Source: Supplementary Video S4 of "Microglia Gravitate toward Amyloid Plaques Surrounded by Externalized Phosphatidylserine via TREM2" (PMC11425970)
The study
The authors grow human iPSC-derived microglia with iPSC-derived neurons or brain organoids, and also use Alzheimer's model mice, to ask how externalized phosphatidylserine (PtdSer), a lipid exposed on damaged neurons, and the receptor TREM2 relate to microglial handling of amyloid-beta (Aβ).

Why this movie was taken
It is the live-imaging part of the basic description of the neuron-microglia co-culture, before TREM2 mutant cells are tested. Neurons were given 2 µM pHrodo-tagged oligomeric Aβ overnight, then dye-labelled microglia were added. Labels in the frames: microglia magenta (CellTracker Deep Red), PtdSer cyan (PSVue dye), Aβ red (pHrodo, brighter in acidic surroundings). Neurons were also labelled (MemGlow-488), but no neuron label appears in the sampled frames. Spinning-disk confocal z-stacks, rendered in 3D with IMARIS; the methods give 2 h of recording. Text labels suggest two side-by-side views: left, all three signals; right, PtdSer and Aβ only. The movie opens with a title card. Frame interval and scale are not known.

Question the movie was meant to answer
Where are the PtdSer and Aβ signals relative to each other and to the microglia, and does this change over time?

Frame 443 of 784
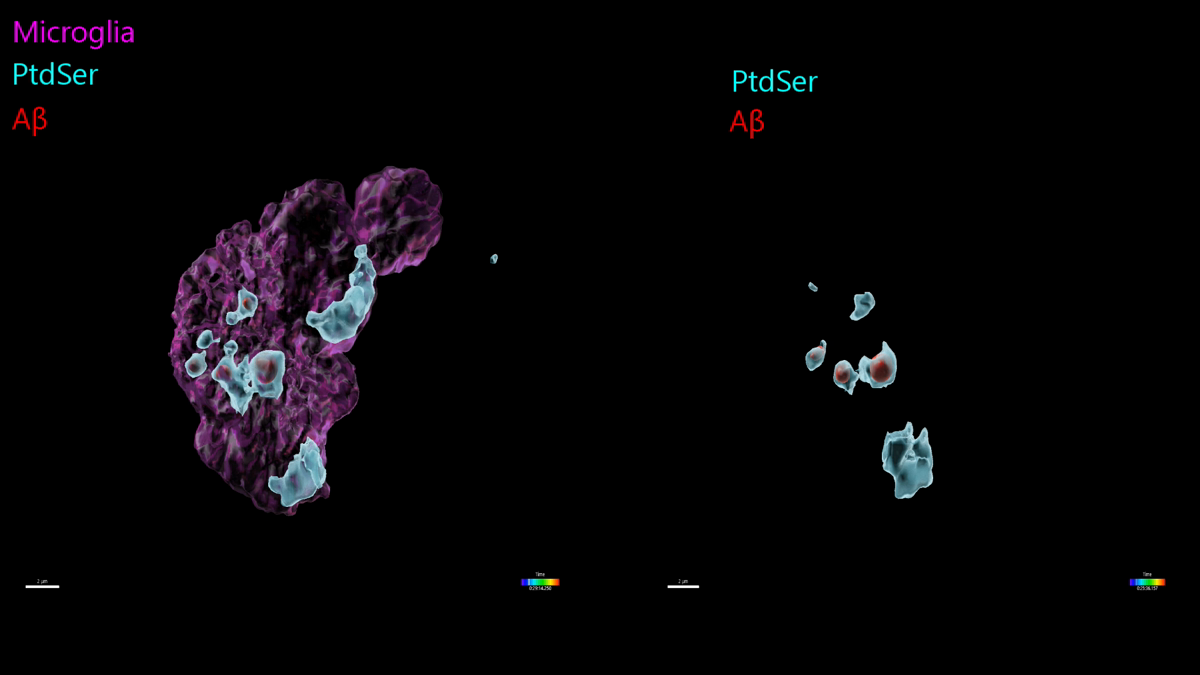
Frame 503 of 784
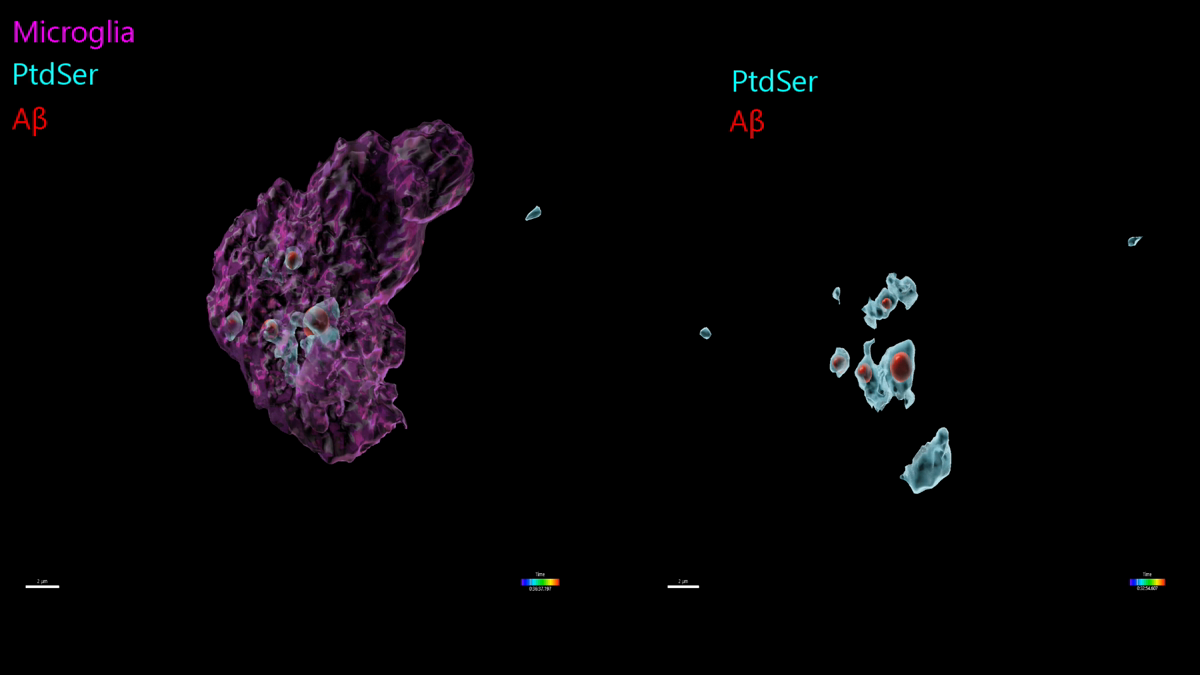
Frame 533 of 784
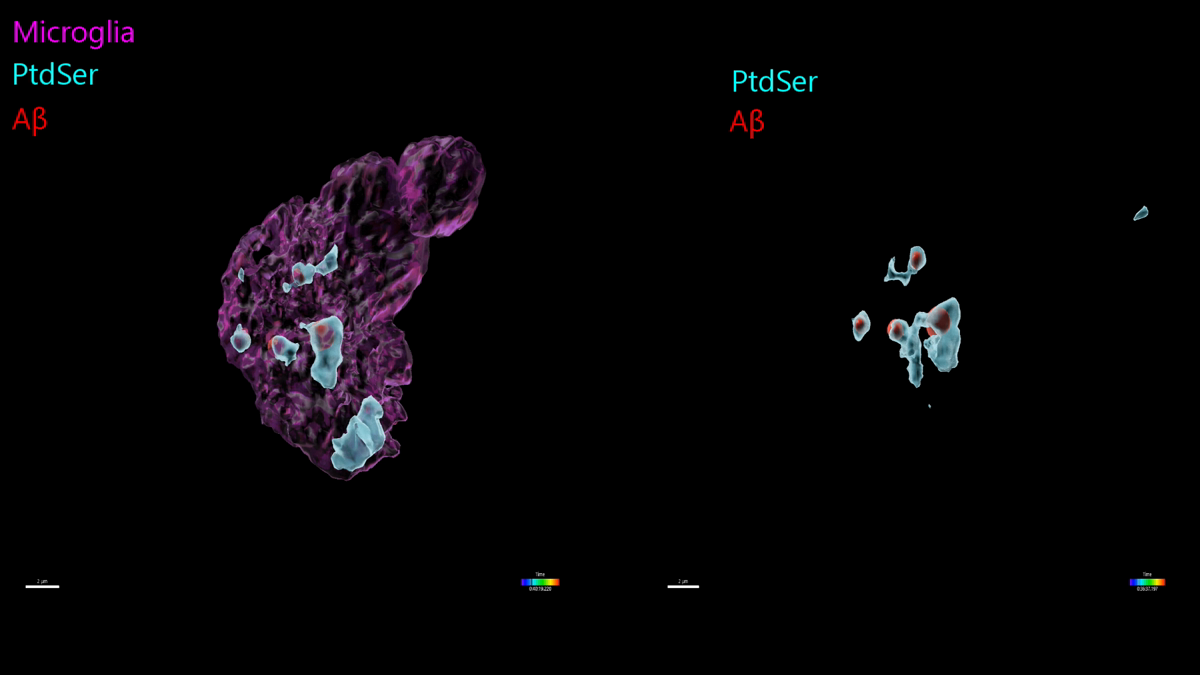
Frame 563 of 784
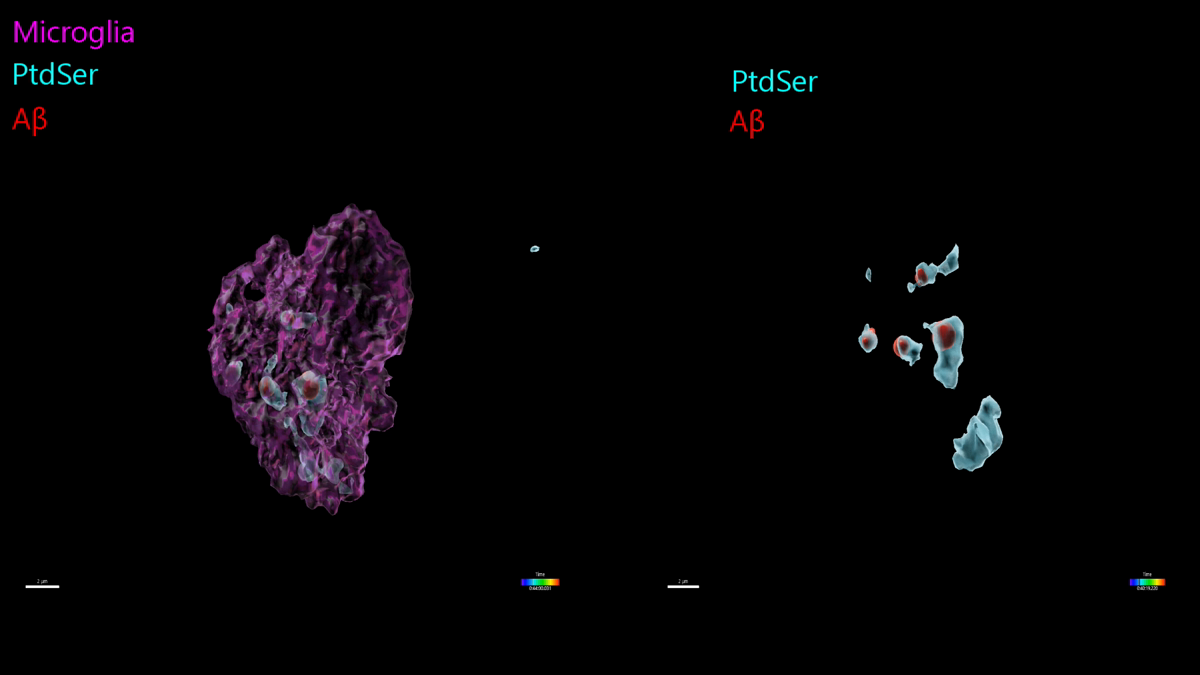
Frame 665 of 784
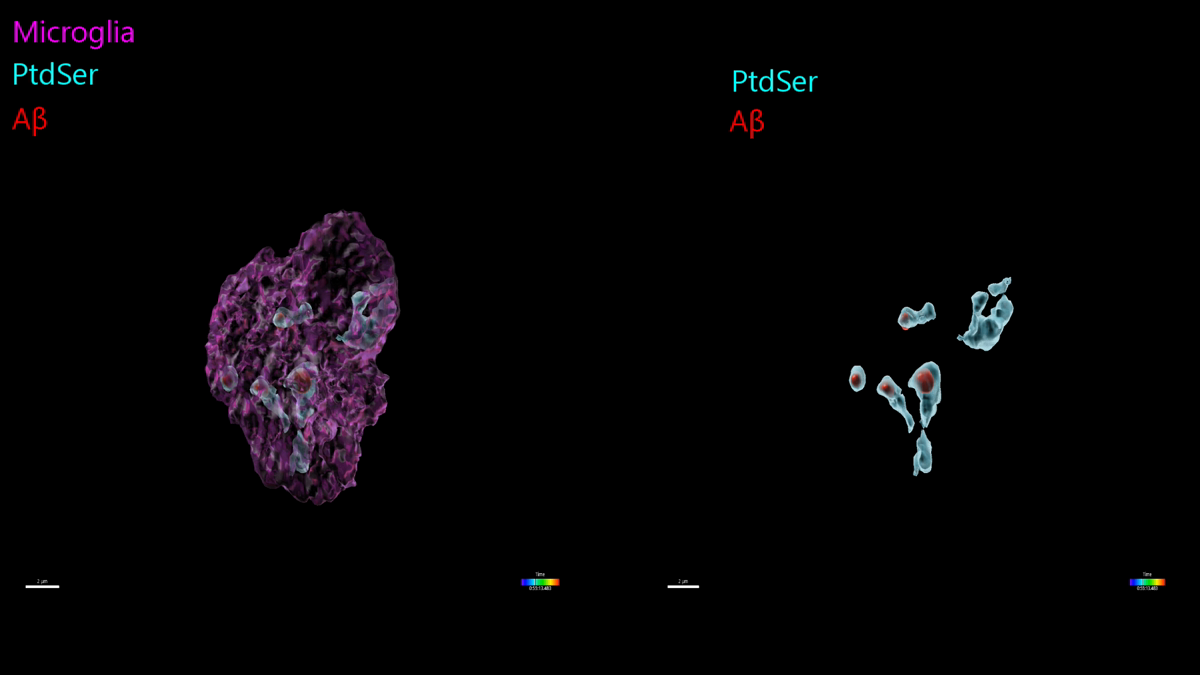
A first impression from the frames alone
Large Aβ-free PtdSer patches switch on and off at two recurring margin sites. Seen: a sheet at the tapered end vanishes and returns within a few minutes, then fragments and re-forms. A flank sheet appears at frame 443, is gone by frame 493, and PtdSer reappears near the same site by frame 647. None is seen arriving or gaining Aβ. Known: living activated phagocytes can expose PtdSer reversibly through scramblases. Inference: the microglial cell may have local PtdSer-exposure sites of its own, or hold neuronal membrane there without internalising it. Fluctuating focus or thresholds could also switch patches near the detection limit.

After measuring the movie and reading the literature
Flickering lipid patches on microglia likely reflect thresholding
In the 3D rendering of one microglial cell, two large amyloid-free patches of phosphatidylserine signal disappear and come back at nearly the same places, and the one raw image printed while a patch is drawn suggests a dim signal crossing a drawing threshold rather than a lipid switching on and off.

A microglial cell eating damaged neuronal material might also show phosphatidylserine (PtdSer) of its own. The first reader saw two large Abeta-free PtdSer patches come and go and asked whether the cell was switching its own lipid exposure.

The test that would decide this, raw PSVue across the gap, cannot be run: the movie shows only computed surfaces and the paper prints no raw panel between 22 and 47 min. What follows about cause is inference from one cell.

Seen: the rendered events are there. The movie holds 19 time points about 3.7 min apart, its two views out of step, so I matched printed times. The tip patch covers 7-9.5 um2 from 25:36 to 32:54, is absent at 36:37, covers 8.1 um2 at 40:19, breaks up, and re-forms; the flank patch is 9.8 um2 at 29:14 only and returns at 55:13. Five of ten tip positions, including two returns, cluster within about 1.3 um; five lie 1-2 um off. The two full flank patches are 0.7 um apart. None of 13 separately segmented patches contains Abeta, though strands join the tip site to Abeta compartments twice.

Of four raw panels in Figure 2f, one (62 min) coincides with a large drawn patch; it shows PSVue puncta at the Abeta spots and nothing distinct at the tip. The same panel faintly shows a round body that the rendering omits, a body also missing at 44:00 and back at 47:43. So surfaces here can drop objects that are still present. In S5 one edge cell shrinks and recovers with its PtdSer and Abeta over the first 15 points.

My explanation is dim PSVue crossing a surface threshold locally (about 60%). Against it: the Abeta compartments are at their largest when the tip is absent, and tip area does not follow theirs (rho -0.22), so no global change will do; later in S5 PtdSer varies while the silhouette barely does; and the raw panels are small and could miss a dim sheet. Neuronal membrane at the cell surface is the main rival (25%). Exposure by the microglial cell itself is not excluded (6%).

S8 shows Abeta-free PtdSer at a microglial margin from 33 min, but in a cell captioned as dying. No other movie establishes reversible patches.

The nearest paper opened, PMC10548173, reports irreversible PSVue rise on neuronal spines. The passages read in the source do not discuss these patches. The flicker is most likely a rendering effect in one cell.

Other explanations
A. Neuronal PtdSer-positive membrane held at, passing or being taken in by the cell (about 25%; may also be the source of the dim signal). For: PSVue-positive neurons in the culture (Fig 2e); strands at 44:00 and 55:13; 5 of 10 tip positions shifted 1-2 um. Against: 0 then 8 um2 at one site in neighbouring points. Untested: neuron dye not shown.
B. Reversible PtdSer exposure by the microglial cell (about 6%). For: recurring sites; reversible exposure by TMEM16F on live cells (abstracts); S8 margin signal. Against: no matching raw signal at 62'; S8 cell is captioned as dying. Untested: no microglial membrane label or calcium signal.
C. Focus or stack clipping alone (about 5%). For: S5, first 15 points. Against: S4 outline at 36:37 is 159.5 um2, neighbours 156.2 and 156.5, and Abeta spots persist.
D. Draw-order hiding: excluded for S4, as the right view has no microglial surface; possible in S8.
E. Repeated or spliced frames: rejected; held copies are ordinary and printed times run in order.
Remainder, about 4%: other.

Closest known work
Nearest paper opened besides the source: PMC10548173 (by passages): PSVue live imaging, microglia-neuron cocultures, Abeta oligomers. Same dye and question; there PSVue rises on neuronal spines rapidly and, in their word, irreversibly. Left over here: on/off of rendered Abeta-free patches at a microglial cell, likely technical.
PMC11425970 (source, by passages): same movie; PtdSer with Abeta uptake, not the flicker.
Abstracts only, not opened: PMC12592367 (TMEM16F reversibly externalises PtdSer on viable cells; tumour context). PMC6345885 (calcium-driven scrambling in Jurkat cells). PMC4712888 (PLSCR1 in macrophage phagocytosis). PMC7359929 (reversible PtdSer on viable neurons, microglial phagocytosis). PMC5485076 (exposed PtdSer membrane passed from apoptotic to viable cells by nanotubes).
No title or abstract opening in 5 searches reports PtdSer patches going on and off at fixed sites on microglia.

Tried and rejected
Global threshold or gain shift: tip area against Abeta-compartment area rho -0.22, p 0.50; against the top compartment -0.24, p 0.44. Abeta compartments and top compartment do covary (0.72, p 0.008), so some fluctuation is shared but does not include the tip (n=12, fused objects partly split by eye). Draw-order hiding: real in the left view, cannot act in the right. Clipping at 36:37: outline unchanged. Cell-fixed or substrate-fixed: an off-cell PtdSer dot keeps a roughly constant offset from the cell, so much of the motion is field drift and the two cannot be separated (inference). S8 as a repeat: later changes in blue area (15,089 to 2,685 to 15,371 px; 2,134, 1,488, 12,719, 2,454) mostly run opposite to magenta area and may be occlusion. S5 as a full match: the link to silhouette was tested only in the first 15 of 27 points.

